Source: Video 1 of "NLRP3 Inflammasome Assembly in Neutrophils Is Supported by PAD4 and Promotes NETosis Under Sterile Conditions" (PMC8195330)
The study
The authors ask whether the NLRP3 inflammasome, a protein complex of innate immunity, has a role in NETosis, the process by which neutrophils form extracellular traps of chromatin. They work under sterile conditions, without bacteria or LPS, and compare neutrophils from wild-type and Nlrp3-deficient mice.

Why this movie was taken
It is the wild-type (Nlrp3+/+) half of a pair; the other movie shows Nlrp3-/- cells. Living neutrophils isolated from peripheral blood lie on uncoated glass and are stimulated with the calcium ionophore ionomycin (4 µM). Single merged panel: gray, DIC; blue, DNA (SiR-DNA); red, endoplasmic reticulum and nuclear envelope (ER-tracker). Spinning-disk confocal with a 60x objective. By the methods, three images were taken before ionomycin, then one every 2 min for the first 80 min and every 5 min after that, up to 4 h; whether the pre-ionomycin images are in this file is not stated. No clock is printed. Scale bar 10 µm.

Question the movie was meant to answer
What happens to the chromatin, the nucleus and the cell membranes of wild-type neutrophils after ionomycin, and when?

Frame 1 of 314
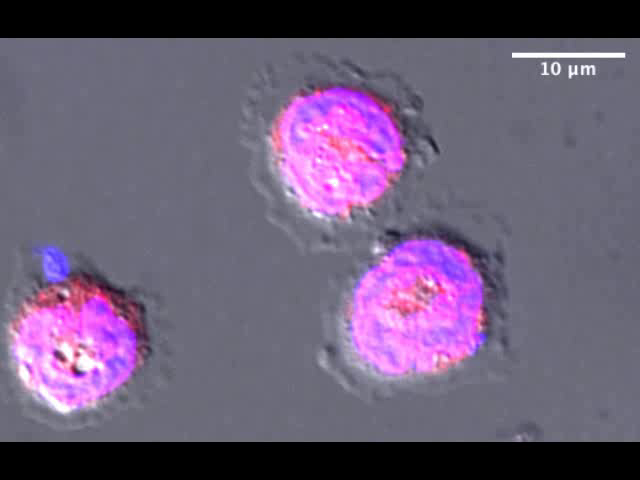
These are three mouse blood neutrophils, short-lived innate immune cells that normally engulf microbes, release granules or, in some cases, expel chromatin as traps. Their nuclei are lobed or ring-shaped, with dense chromatin held inside a lamina and a nuclear envelope continuous with the ER. Ionomycin lets calcium flood in without any microbe. In other work this activates PAD4, which citrullinates histones and loosens chromatin, while the cytoskeleton, ER and lamina are taken apart. For the chromatin to get out, both the nuclear envelope and the plasma membrane must open. The experiment asks how NLRP3 contributes, and these wild-type cells show the course when it is present.

For now all three cells look intact and attached: each has a thin, ruffled skirt of membrane spread on the glass around a thicker body. SiR-DNA is confined to the bodies and still patchy, and in the two lower cells it surrounds a DNA-poor centre, rich in ER-tracker in one, which fits a ring nucleus. ER-tracker overlaps much of the DNA, probably from ER and envelope above and below it. The nuclei span nearly the whole body, about 11 µm, so flattening or early swelling is possible; whether ionomycin is already present is unknown. A small DNA-positive body beside the left cell is probably debris or a platelet-sized fragment, not a trap.

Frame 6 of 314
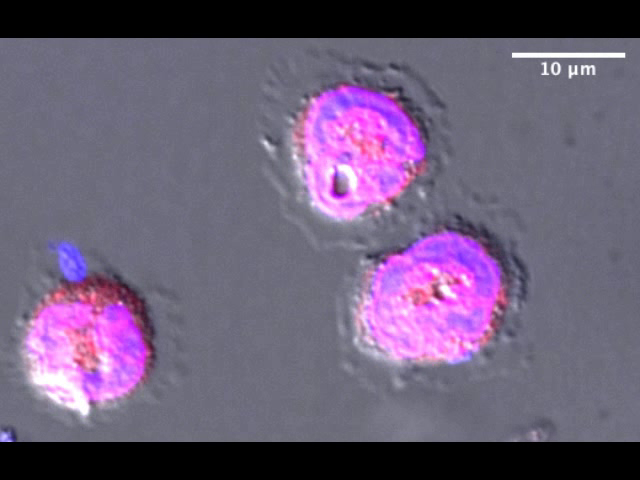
The neutrophils are still alive and moving their membranes, and NETosis has not visibly begun. The clearest change is in the upper cell, where a cavity free of both DNA and ER-tracker appears and widens to roughly 2-3 µm. It is probably a fluid-filled vacuole, perhaps a macropinosome or fused endosomes, though a deep fold in the cell surface could look the same. In the left cell, similar small central structures have gone and a steep membrane ruffle has risen at one edge, so the actin cortex is still working. Because such structures come and go and the time of ionomycin addition is unknown, they cannot be assigned to the calcium signal.

The chromatin stays patchy and confined, with no clear nuclear swelling, and in the upper cell it now also encircles an ER-rich centre, suggesting that all three nuclei are ring-shaped. The thin membrane skirts persist; the cells' common displacement is a field shift, not migration.

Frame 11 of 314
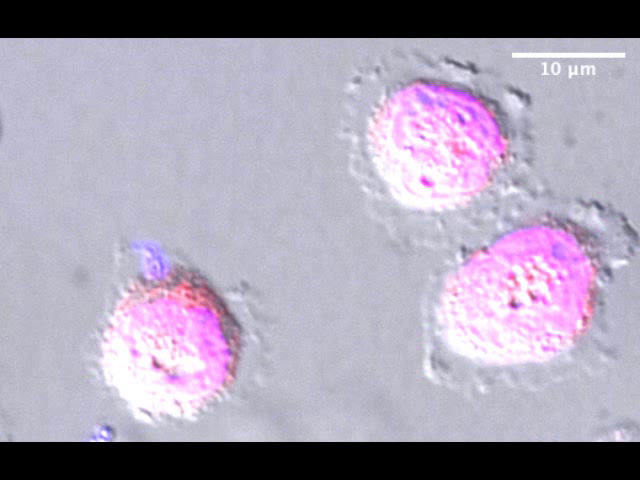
The upper neutrophil has closed or emptied its cavity. Only a small dark pit remains at about the same place, so the cavity was transient: a macropinosome that shrank or fused with the surface, or a fold that flattened out. The left cell has also lost its steep ruffle and become rounder. All three bodies now have a finely pebbled surface, while their thin skirts stay attached and look more ragged. The lower right cell carries a frilled sheet on its outer side. Together these suggest that the actin cortex is being reorganised, as a calcium rise could cause, and ionomycin may have been added here, since field position and illumination jump together. However, the field also shifted earlier, and ordinary ruffling or a focus change could look similar.

The chromatin remains inside the cell bodies. Its patches look fainter, but the brighter DIC washes out both dyes, so this is not yet evidence of decondensation. ER-tracker still marks a cap beside the left nucleus, so the ER has not clearly broken up.

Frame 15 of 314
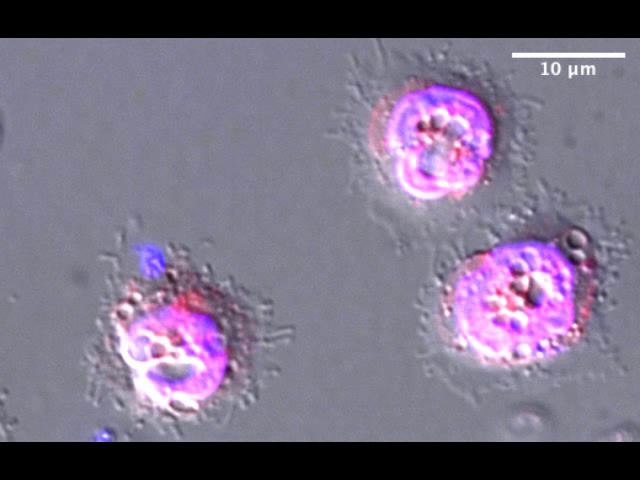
All three neutrophils now respond together, their surface and internal membranes reorganising while the chromatin stays shut in. The broad skirts have given way to many thin, radiating processes, probably retraction fibres and microspikes left as a calcium-driven loss of cortical actin lets the sheets collapse. Round vacuoles about 1-2 µm across, without clear ER-tracker filling, appear among and beside the nuclei, and the left cell has a larger cavity. They could be swollen endosomes or fused granules; the pair at the edge of the lower right cell could instead be blebs or early microvesicles.

The nuclei now stand out from the cytoplasm and their SiR-DNA footprints are about 1 µm narrower than before the response, so they are probably being drawn together from a flattened shape, though a focus change contributes. SiR-DNA remains patchy and enclosed, and the upper nucleus is still lobed: neither decondensation nor rupture is visible. This is the fifth distinct image, so if the three pre-drug images are included, ionomycin was added just before the previous one, where field and illumination jumped, and this response took only about 2-4 min.

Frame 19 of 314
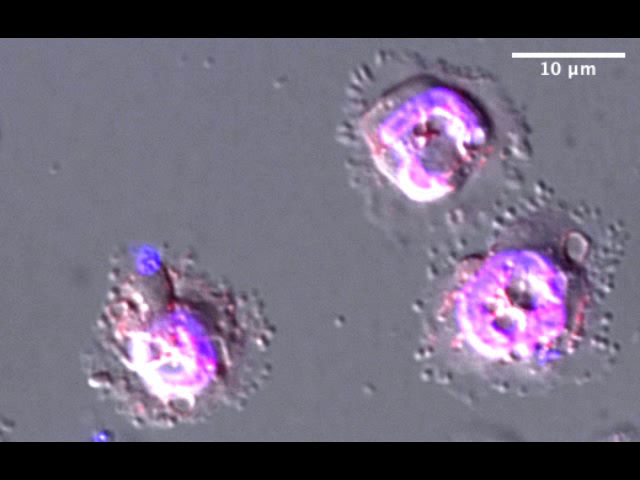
The neutrophils now appear to be breaking their outer membrane into vesicles, an early step of NETosis that precedes any chromatin release. In all three, the thin radiating processes have become rings of beads under 1 µm across, probably within one imaging interval (about 2 min). Loss of cortical actin would let membrane tubes pearl and pinch off as microvesicles; in other ionomycin-treated neutrophils such shedding always follows actin disassembly (PMC7502743). A few new specks lie on the glass between cells, but most beads could still be tethered.

The ER is probably fragmenting too: ER-tracker is more punctate around the lower right nucleus, and the left cell's cap has broken into patches. A smooth bulge has risen between that cell's nucleus and the DNA-positive body, probably a bleb where membrane detached from cortex. The small vacuoles at the upper cell's centre have given way to one larger space, perhaps by fusion.

The chromatin remains enclosed and patchy, and the left and lower right nuclei narrow by a further 0.7-0.9 µm, so swelling has not begun. A small SiR-DNA patch now stands apart from the lower right nucleus, but it already sat at that cell's edge before the response, so it is probably attached debris rather than released chromatin.

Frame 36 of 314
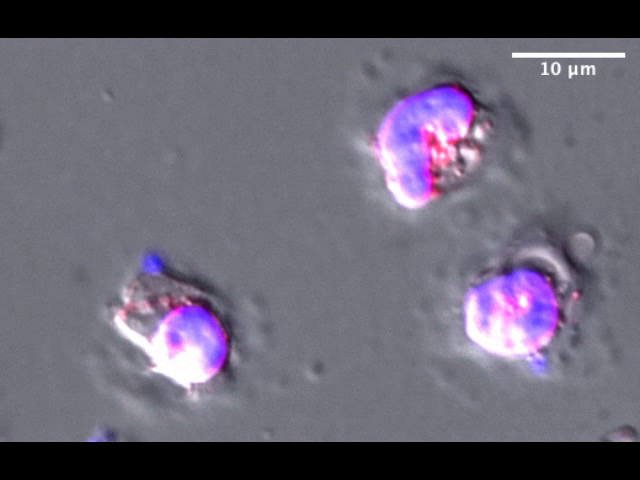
The neutrophils' nuclei are losing their lobes and rounding up, the first clear change of nuclear form after ionomycin, over roughly 8 min at 2 min per image. The left and lower right nuclei are now nearly spherical, with no open centre, and the upper one has become a thick crescent. Loosening chromatin or a weakened lamina and cytoskeleton could let a folded nucleus relax this way. The lower right nucleus keeps narrowing, from about 9.7 to 8 µm, so it has rounded from a flattened shape rather than visibly swollen. The final image is focused higher, which exaggerates the smoothness and blurs the beads on the glass, so their fading is not evidence of loss.

SiR-DNA is more even but still patchy. It stays sharply bounded, with ER-tracker outlining much of the edge, so the envelope still holds the chromatin. The remaining ER-tracker is mostly granular, fitting ER vesiculation. A clear dome has risen beside the lower right nucleus, probably a plasma-membrane bleb or large vacuole.

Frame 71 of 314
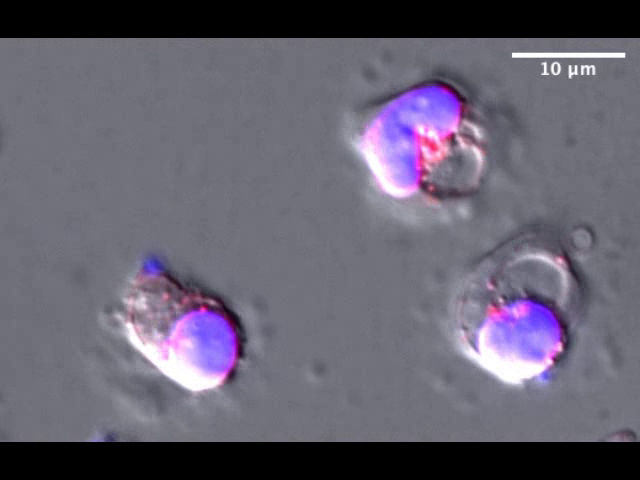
The neutrophils are swelling and clearing around their nuclei, while the chromatin is still held inside. Over roughly 16 min, the lower right cell's clear dome widens and its outer membrane lifts away as a thin, nearly transparent envelope around both dome and nucleus. Its curved rim now lies inside that envelope with ER-tracker granules along it, so it is more probably a large vacuole than the bleb I also considered, though overlapping heights could mislead. In the upper cell, the small vesicles beside the nuclear notch give way to one round compartment about 5 µm wide, probably by fusion or water entry. The left cell's angular cytoplasm fills out into a smooth outline. Sustained calcium probably weakens the cortex and upsets ion balance; leakage through the plasma membrane is possible but not shown.

SiR-DNA becomes more even, especially in the lower right nucleus, suggesting early decondensation. Yet that nucleus narrows slightly to about 7.4 µm, and all three keep sharp borders. ER-tracker has gathered into patches facing the vacuoles, fitting continued ER remodelling.

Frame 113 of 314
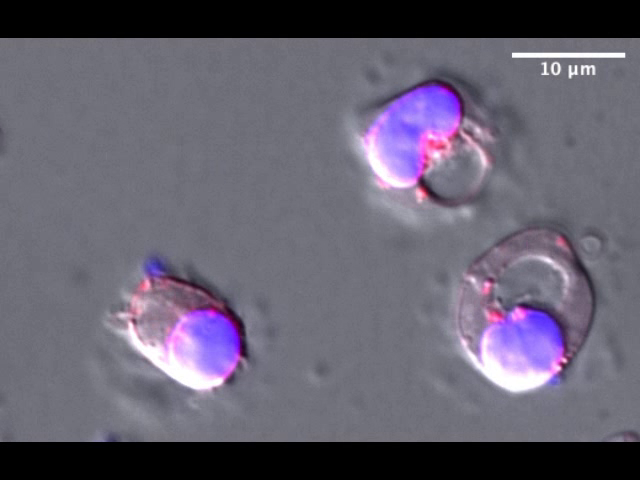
The lower right neutrophil keeps swelling, and its cytoplasm is losing organisation while the nucleus still holds its DNA. Over roughly 20 min, its outer membrane expands from about 11 to 12 µm across and ER-tracker spreads as a faint haze through the cytoplasm, beside persistent bright clumps. Either the ER has broken into vesicles too fine to resolve, or dye is redistributing as membranes become leaky. The haze stays out of the large cavity, which supports a membrane-bound vacuole.

The upper cell's vacuole grows slowly and rounds up, while its nucleus relaxes from a notched crescent to a bean, squeezing ER into the shrinking notch. The left cell's granular cytoplasm turns smooth, most clearly at the end, perhaps from granule loss or dilution by water.

SiR-DNA is smoother in the upper nucleus, fitting slow decondensation. The lower right nucleus stays near 7.3 µm and the left gains at most 0.5 µm, so plasma-membrane and ER changes run well ahead of nuclear swelling, with no DNA visible in the cytoplasm.

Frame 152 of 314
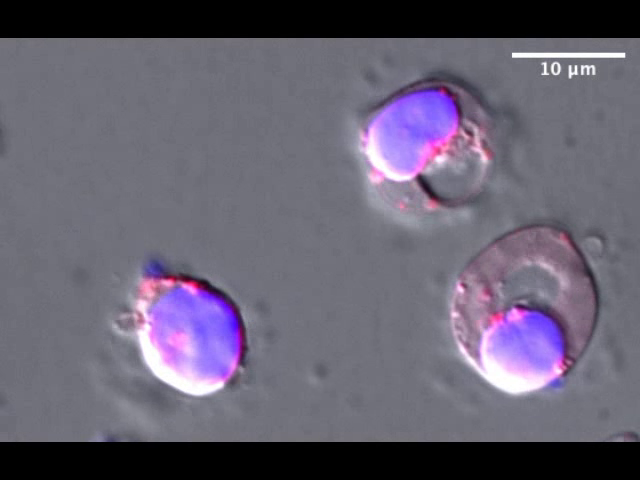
The left neutrophil's chromatin has suddenly expanded, the first clear nuclear swelling in this movie. Within about 4 min its SiR-DNA area widens from roughly 6.7 to 8.5-9 µm, then changes little, while the cell outline barely grows. The DNA takes over the cytoplasm's space and crowds ER-tracker into a cap at one side. PAD4-driven loosening could build outward pressure until the lamina gives way, which would explain the jump. The border stays smooth, so whether the envelope only stretched or also tore, letting chromatin into the cytosol, cannot be told. The plasma membrane still holds the DNA.

The other two cells lag. The upper cell's outer membrane lifts off its nucleus, and a faint ER-tracker haze with scattered granules fills the gap, repeating the lower right cell's earlier course. The lower right cell reaches nearly 13 µm and its vacuole shrinks, yet its nucleus stays near 7.3 µm. Cytoplasmic swelling therefore does not by itself set when chromatin expands.

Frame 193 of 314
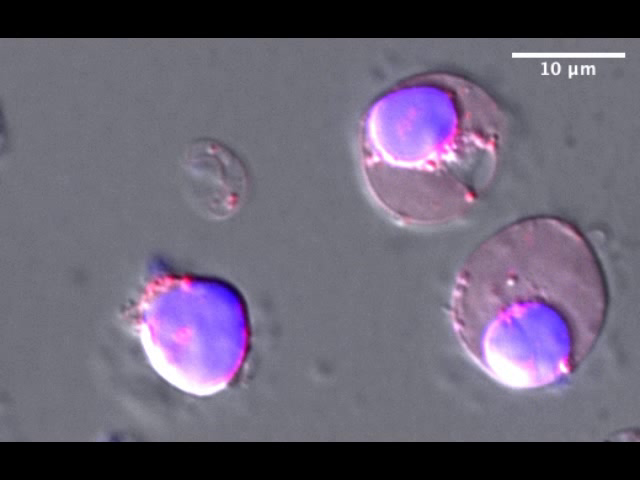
The upper neutrophil now follows the lower right cell's course: its outer membrane swells from about 12 to 13 µm, an ER-tracker haze fills the widening cytoplasm, and its large vacuole shrinks to a wedge. Its nucleus loses the last of its notch and becomes nearly round, its long axis shortening from about 9.5 to 8 µm, so it is relaxing rather than swelling.

In the lower right cell the vacuole's rim turns granular, then the haze fills its space over several images. The vacuole probably shrank by losing fluid to the cytoplasm, or its membrane broke up. The cell enlarges to nearly 14 µm, but its nucleus gains at most 0.3 µm.

The left cell's chromatin creeps on to about 9.5 µm, a slow phase after its jump. No cell shows DNA outside its outer membrane.

A DNA-free, ER-tracker-positive vesicle about 6-7 µm long appears above the left cell between images, probably drifting in as a cytoplast or shed bleb.

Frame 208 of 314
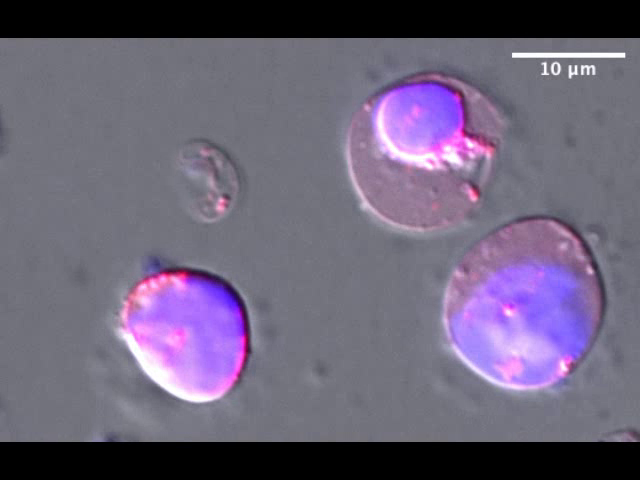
The lower right neutrophil's nucleus has apparently burst inside the cell, leaving chromatin in the cytosol but not yet outside. Between two successive images, SiR-DNA jumps from a sphere about 8 µm wide to an uneven mass about 12 by 10 µm, then spreads by another micrometre or so over the next three. The sharp nuclear rim vanishes, the upper margin becomes diffuse, and ER-tracker spots once at the nuclear edge now lie over the DNA. This fits sudden envelope and lamina rupture, releasing loosened chromatin under pressure, better than stretching alone; in other neutrophils the lamin B1 layer tears just as chromatin begins to expand (PMC6138659). The DNA does not mix through the whole cell, so it probably remains a cohesive gel. The outer membrane stays about 14 µm wide and still holds it.

The left cell's DNA spreads beneath its ER cap, now a thin beaded rim, until it nearly fills the cell. An earlier rupture like this one is plausible. The upper cell swells to about 14 µm, but its nucleus stays compact near 8 µm, so nuclear opening remains asynchronous and abrupt.

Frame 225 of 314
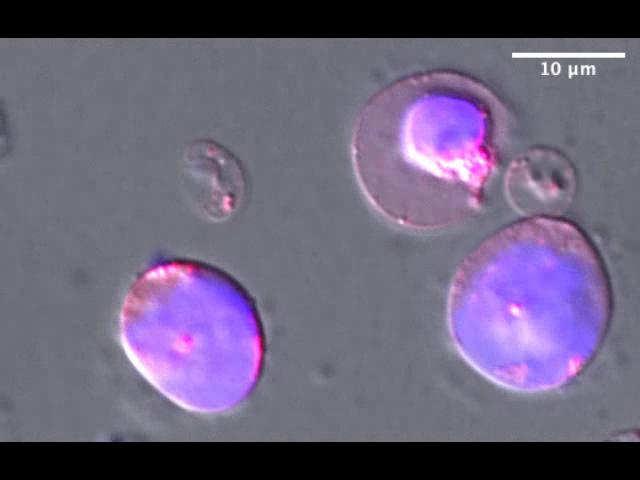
The neutrophils' freed chromatin keeps spreading slowly, but no plasma membrane has opened. In the lower right cell, the diffuse DNA edge advances about 1.5-2 µm, narrowing the DNA-free cytoplasm by roughly half while the outer membrane barely grows. That gradual advance fits a loosening chromatin gel that swells and takes up cytosol after the abrupt rupture.

The left cell now swells as a whole, from about 12 to 13 µm, with its chromatin. A small dark cavity appears beneath its ER cap and then fades, leaving an ER-tracker haze, so a vacuole probably collapsed there.

The upper nucleus stays compact at 7.6 µm but shifts about 2 µm toward the ER clump, roughly half of it in one step and the rest over the next images. It may be loosely tethered there in a cytoplasm without much cytoskeletal support, though cell rotation is possible.

The new DNA-free vesicle, about 6 µm wide, entered from outside the field, so these cells did not just shed it; the earlier vesicle probably drifted in too.

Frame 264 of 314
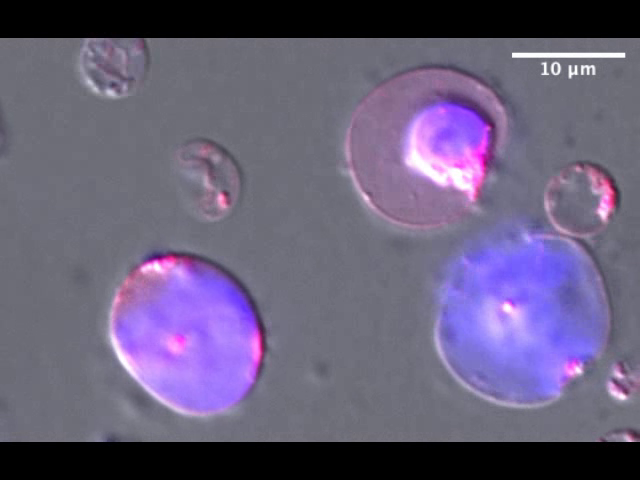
The lower right neutrophil has opened its plasma membrane and begun releasing chromatin, completing NETosis for this cell. First, its loosened chromatin slowly filled the remaining DNA-free cytoplasm, reaching the membrane almost all round while the cell widened only slightly, to nearly 15 µm. Then, between two successive images (5 min apart if the schedule holds), the outline facing the upper cell disappears and diffuse SiR-DNA reaches about 0.5-1 µm beyond it.

The ER-tracker haze fades and DIC relief flattens in the same step, fitting loss of cytosol through the hole. The rest of the rim persists, so rupture is local, and the DNA then starts to pull away from the opposite margin, as if the gel moved toward the opening. Most chromatin stays in place, with bright ER remnants still embedded. Swelling pressure on a membrane without cortical support probably caused the break, as proposed for other neutrophils, where chromatin swelling ruptures the membrane (PMC6138659).

The left cell widens about 1 µm but still holds its chromatin. The upper nucleus remains compact, its ER packed against it, so nuclear opening is not yet universal.

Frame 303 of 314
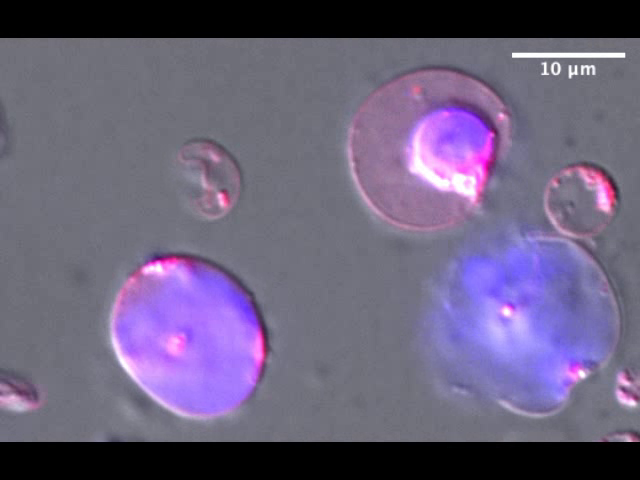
The lower right neutrophil's plasma membrane keeps tearing after the first break. Over roughly 45 min (at 5 min per image), the gap that began facing the upper cell extends down the adjacent side until almost half the rim is missing. The remaining lower edge ends freely and recedes, suggesting a membrane too weak to reseal. SiR-DNA follows the gap, spreading only 1-2 µm past the old outline as a diffuse fringe. The chromatin thins but denser patches persist, so it behaves as a slowly swelling, cohesive gel, not long ejected strands; dye loss or bleaching could add to the fading.

The left neutrophil barely grows, but its DNA fills most of the last pocket beneath the ER cap. Its membrane still holds, so full intracellular spread does not immediately cause release.

The upper nucleus stays near 7.5 µm. Single ER-tracker specks change place in its cytoplasm between images, fitting loose vesicles in a fluid with little cytoskeletal restraint. It remains the cell with swelling and ER breakdown but no chromatin expansion.

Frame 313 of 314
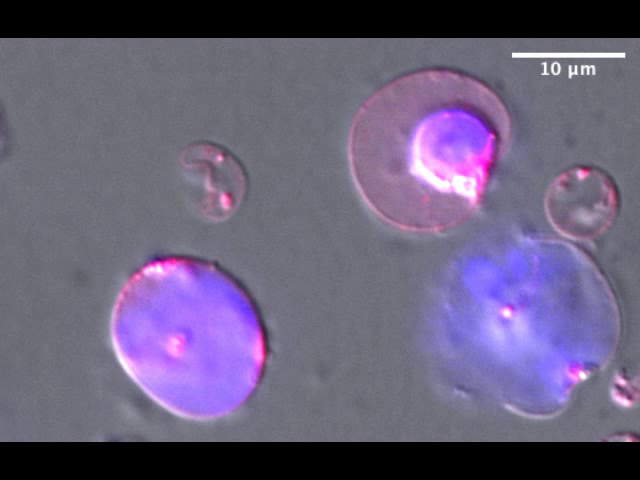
The neutrophils have almost reached a standstill over these last roughly 10 min. In the lower right cell, the torn membrane gains little, and SiR-DNA keeps its patches and diffuse fringe, so the chromatin gel is close to swelling equilibrium or still held by residual membrane and ER. A small ER-tracker remnant inside its intact rim disappears, perhaps by detaching. The left cell still holds its expanded chromatin. The upper nucleus stays compact while loose ER specks again change place.

The DNA-free vesicle touching the lower right cell changes most: its ER-tracker cap largely disappears. The cap has vanished and come back between images several times before, each time at a different place on the rim, so the vesicle is most probably tumbling, carrying its cap in and out of the focal plane, rather than losing its ER.

The movie therefore ends with three cells at successive stages: ER breakdown and swelling, intracellular chromatin expansion, and release. All three lost surface order early, but only two expanded their chromatin and one released it. How NLRP3 contributes cannot be judged without the knockout movie.

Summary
Neutrophils can expel chromatin as traps once nuclear and plasma membranes open. Here calcium entering through ionomycin probably drives this by weakening cortex and lamina and loosening chromatin. No clock is printed; times count the distinct images, assume the stated schedule and three pre-drug images, and run from a shared jump in field and illumination that probably marks ionomycin addition.

Within about 5 min all three cells collapsed their skirts into beaded, microvesicle-like structures, their ER began fragmenting and their nuclei narrowed. By about 13 min the nuclei were losing lobes. From about 10 to 50 min large vacuoles grew, and the lower right cell's outer membrane ballooned while an ER-tracker haze filled its cytoplasm.

The left cell's chromatin expanded abruptly at about 53 min. The lower right cell's did so at about 95-100 min, then spread slowly as a gel. At about 170-175 min its plasma membrane opened locally, and the tear widened until about 225 min. At the end, close to 4 h, the left cell still held its expanded chromatin, and the upper cell a compact nucleus in swollen cytoplasm.

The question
The movie answers it partly. The order is clear in the lower right cell: surface beading and ER fragmentation (frame 19), nuclear rounding (36), vacuole growth and swelling (71–113), chromatin expansion into the cytosol (208–225), then plasma-membrane rupture and limited release (264–303). The left cell shows chromatin expansion (152) without release, and the upper cell stops before expansion, so timing varies widely.

Envelope rupture is inferred from the sudden spread of DNA and the lost nuclear rim, because ER-tracker does not resolve the tear. PAD4 activity, lamina and actin are unlabelled. In the companion Nlrp3-/- movie, three cells also shed beads, round their nuclei, grow vacuoles and swell with a haze. One nucleus abruptly loses its smooth edge and spreads from about 6.4 to 7.5 µm, but its DNA never fills the cell, and no plasma membrane opens. The early steps therefore do not need NLRP3; full chromatin expansion and release might, but three cells per genotype cannot prove it.

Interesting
1. Cytoplasmic swelling and nuclear opening separate. The upper cell swelled to about 14 µm with its ER disrupted, yet its nucleus stayed near 7.5-8 µm. Nuclear opening may need its own threshold, perhaps histone citrullination or lamina cleavage. The observation is firm, the cause a guess. Test: image lamin and a nuclear calcium reporter live, then stain the same cells for citrullinated histone H3.

2. Chromatin moves at two speeds: a jump within one or two images, then slow spreading for tens of minutes. This fits barrier failure followed by gel swelling, as in other neutrophils, where lamin B1 tears when chromatin starts to expand (PMC6138659). Confidence is moderate. Test: image lamin and a nuclear import reporter every few seconds, and vary osmolarity.

3. Large vacuoles grow, then vanish before the lower right cell's nucleus opens, while the upper cell's vacuole also shrinks without opening. They may buffer water or add membrane; they are clearly not sufficient. Their identity is uncertain. Test: label with extracellular dextran and LAMP1, and block macropinocytosis or V-ATPase.

